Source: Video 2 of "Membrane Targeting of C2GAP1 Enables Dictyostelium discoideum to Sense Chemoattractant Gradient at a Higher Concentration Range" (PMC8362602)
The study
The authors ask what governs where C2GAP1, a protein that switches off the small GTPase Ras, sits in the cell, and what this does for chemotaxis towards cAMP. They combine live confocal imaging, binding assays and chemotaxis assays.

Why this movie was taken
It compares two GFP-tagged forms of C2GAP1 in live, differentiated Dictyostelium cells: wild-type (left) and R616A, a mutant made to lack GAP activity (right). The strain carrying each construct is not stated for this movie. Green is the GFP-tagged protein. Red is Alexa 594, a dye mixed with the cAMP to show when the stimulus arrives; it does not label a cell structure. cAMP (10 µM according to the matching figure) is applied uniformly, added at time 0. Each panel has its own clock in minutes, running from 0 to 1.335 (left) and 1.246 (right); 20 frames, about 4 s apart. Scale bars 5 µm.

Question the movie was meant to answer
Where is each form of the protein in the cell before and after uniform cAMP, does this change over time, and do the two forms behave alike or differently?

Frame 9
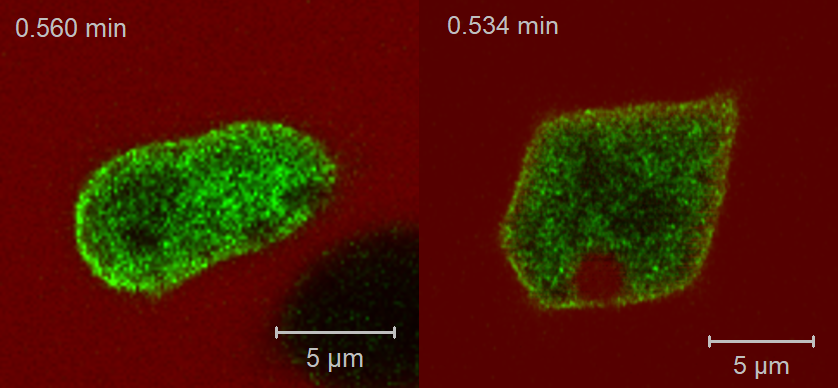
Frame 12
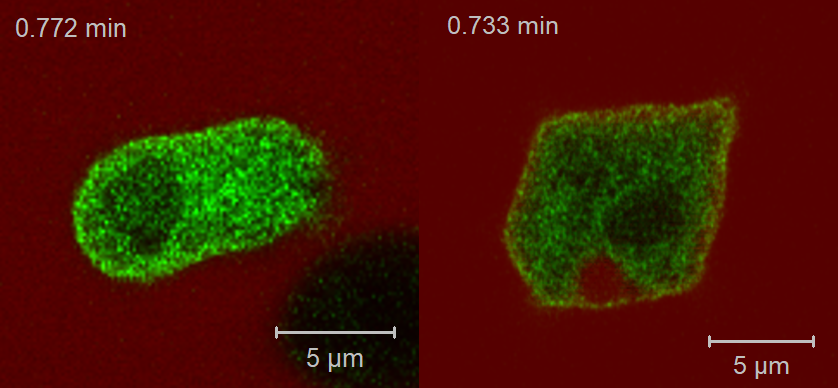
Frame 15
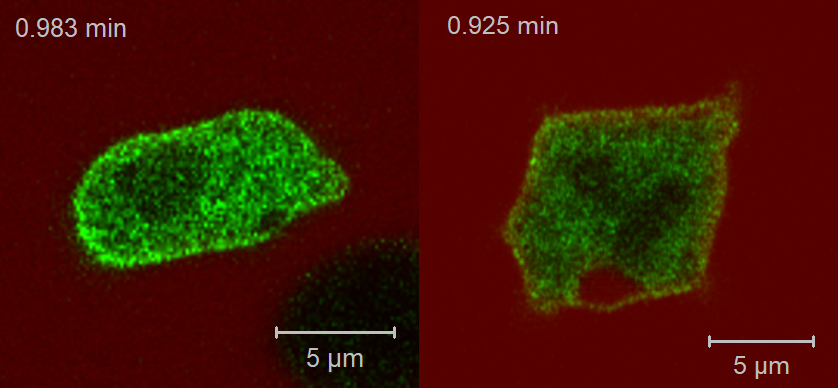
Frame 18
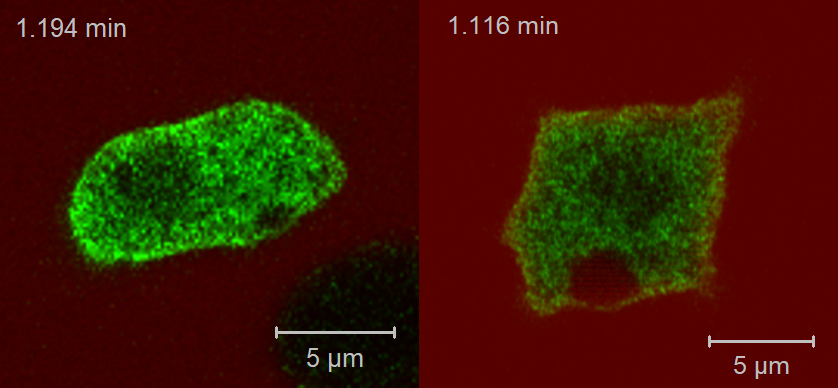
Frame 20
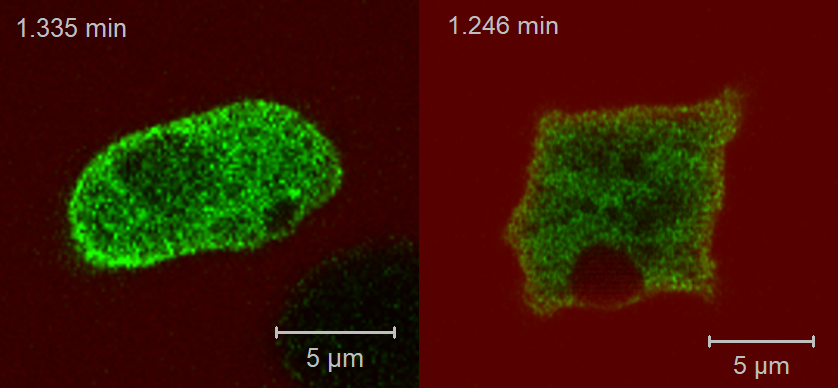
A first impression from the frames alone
Weak, patchy second membrane accumulation of wild-type C2GAP1 with no visible counterpart in R616A. Frames: the wild-type edge rises from about 1.15 to 1.3 times cytosol by frame 14, fluctuates, stays bright at one corner of the blunt end and ends near 1.35. R616A falls to about 1.1. Inference: this could be the beginning of a second, sustained phase that needs GAP activity or an intact GAP domain, although the first phase does not. Because the rise only regains the resting level, plain recovery of basal cortical binding is an equal alternative. Focus change and one cell per form leave it open.

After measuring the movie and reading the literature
Wild-type C2GAP1 partly returns to cell edge
In the one wild-type cell filmed here, C2GAP1 leaves the cell edge after its first brief visit and partly returns about 55 seconds after the movie starts, without exceeding its resting level; a second wave of this protein at about one minute is already described, and the single mutant cell cannot show that the mutation abolishes it.

The tests that would decide this cannot be run here: there is one R616A cell, no membrane marker, no z-stack and only 80 s. The repeat that could be run failed: 0 of 2 reliably measured wild-type cells in Video 1 show a late rise by 64-66 s.

What is seen: both forms of C2GAP1 go to the cell edge by about 20 s and leave by about 35 s. In the wild-type cell the rim-to-cytosol ratio goes from 1.45 at rest to 2.21, drops to 1.26 in frames 9-13, and stays near 1.36 in frames 14-20. The cytosol dims at the same frame and neither edge width nor cell area steps there, so I think this one cell has a real partial return. It never exceeds rest and almost vanishes under one of four segmentation settings. The bright corner is not a special site: relative to cytosol it is no brighter than at rest or on the top side, and an out-of-plane halo lies beside it.

R616A starts lower (1.15), returns to that level (1.19) and drifts to 1.08. The drift follows cell area and edge blur, and a vacuole bulges at its lower edge. It had no undershoot to recover from. With wild-type cells themselves differing, its lack of a late rise says little about the mutation.

Other evidence is mixed. In Video 1 the motile wild-type cell stays flat at the edge although its cytosol dims slightly, the latrunculin cell declines, and a poorly segmented neighbour rises. An iplA- latrunculin cell has a clear late rise, so the measure can find one. The paper's average of five latrunculin cells shows a plateau slightly above rest. Figure 2D shows these two cells only to 30 s.

A second wild-type wave is already in print. PMC13163001 cites earlier work for withdrawal at about 30 s and a second translocation at about 1 min, which fits frames 14-20; its own membrane fractions place the sustained phase after 60 s, which fits less well. Whether this cell shows that wave or only regains resting binding is undecided.

Only a need for GAP activity in the second wave would be new. No paper I opened tests it; Xu et al. 2017 could not be opened. GAP-inactive CAPRI translocates normally in neutrophils, while R616A's stated lipid preference leaves a difference conceivable. I put it at 7%. The deciding test is many c2gapA- cells of each form, with latrunculin and a membrane marker, for three minutes.

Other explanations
(1) The second phase needs GAP activity or an intact GAP domain: about 7%. For: no rise or second cytosolic dip in 1 of 1 R616A cell; the paper says R616A prefers PI(4,5)P2 and WT has better affinity for PI(3,4,5)P3, so altered lipid binding is conceivable (inference). Against: 0 of 2 reliable WT cells in Video 1 show the rise either, so its absence in one R616A cell carries little weight; R616A had no undershoot to regain.
(2) Cell-to-cell variation, including recovery of different resting levels, explains the WT/R616A contrast: about 65%. For: Video 1 WT cells vary in the same way; R616A is back at rest by frames 9-13.
(3) Shape, focus and segmentation: about 30% for the WT rise and 50% for the late R616A decline. For: R616A correlations with area and blur, vacuole bulging at its lower edge, WT corner halo, WT respreading after frame 14 and weak setting. Against for WT: no step in area or edge width at frame 14.
(4) Unequal stimulus history: under 5%. Displayed red falls 105 to 52 in the WT panel and stays at 86, apparently clipped, in R616A. Bleaching or dilution cannot be separated; 10 µM should stay saturating (established knowledge).
(5) Saturation or bleaching of green: unlikely; at most 4% of WT rim pixels saturate at the first peak and about 1.5% late, and green does not fade overall.
Probabilities are not exclusive.

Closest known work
PMC13163001 (2026; opened, sections 3.2-3.7 read in part, figures not seen): nearest. Same: C2GAP1, uniform 10 µM cAMP, a second WT phase; it says earlier work (its refs 28, 31) showed withdrawal at ~30 s, second translocation at ~1 min and oscillatory recruitment. Differs: its biphasic result is from LatB-treated populations by membrane fractionation, with first dissociation by ~60 s and a sustained phase to 180 s. A word search for R616 and GAP activity gave no hit.
PMC9630474 (2022 review; opened, read in part): C2GAP1 acts in persistent adaptation; GAP-inactive CAPRI translocates like wild type in neutrophils, for translocation in general, not a late phase.
PMC8362602 (source; opened). Xu et al. 2017 was not found in the search and not opened, so whether it tests R616A late is unknown.
Left as new: only the absence of a late return in R616A, seen in 1 of 1 cell.

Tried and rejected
Measurements against the finding or against my reading:
- Video 1 WT motile cell: rim peak/cytosol 1.09 (25-35 s), 1.06 (35-45), 1.04 (45-55), 1.07 (55-66); rest 1.22. The last change is within its SD of 0.03. Its cytosol does fall from 118 to 113 over that time, which by the authors' own measure could hint at a weak late return, but area also falls.
- Video 1 WT LatB cell: 0.93, 0.87, 0.83, cytosol rising; rest 0.99; no return.
- Video 1 WT neighbour: 1.00 (45-55 s) to 1.15 (55-66 s), in favour, but many frames failed segmentation and area changes 687 to 871; not counted.
- iplA- LatB cell: 2.08 (25-35 s) to 2.47 (45-55 s), a clear late rise in 1 of 1 cell with constant area; outline bulges appear late. It shows that the measure can find a second rise; different strain, not evidence on R616A.
- WT whole-outline rim without nucleus: fluctuates 0.95-1.02 in frames 14-20.
- One of four segmentation settings leaves a gain of 0.015.
Rejected: corner hot spot, bleaching and saturation as causes. The first profile run failed on empty bins and was redone. The measure detects the first wave in every reliably segmented WT, R616A and iplA- cell.

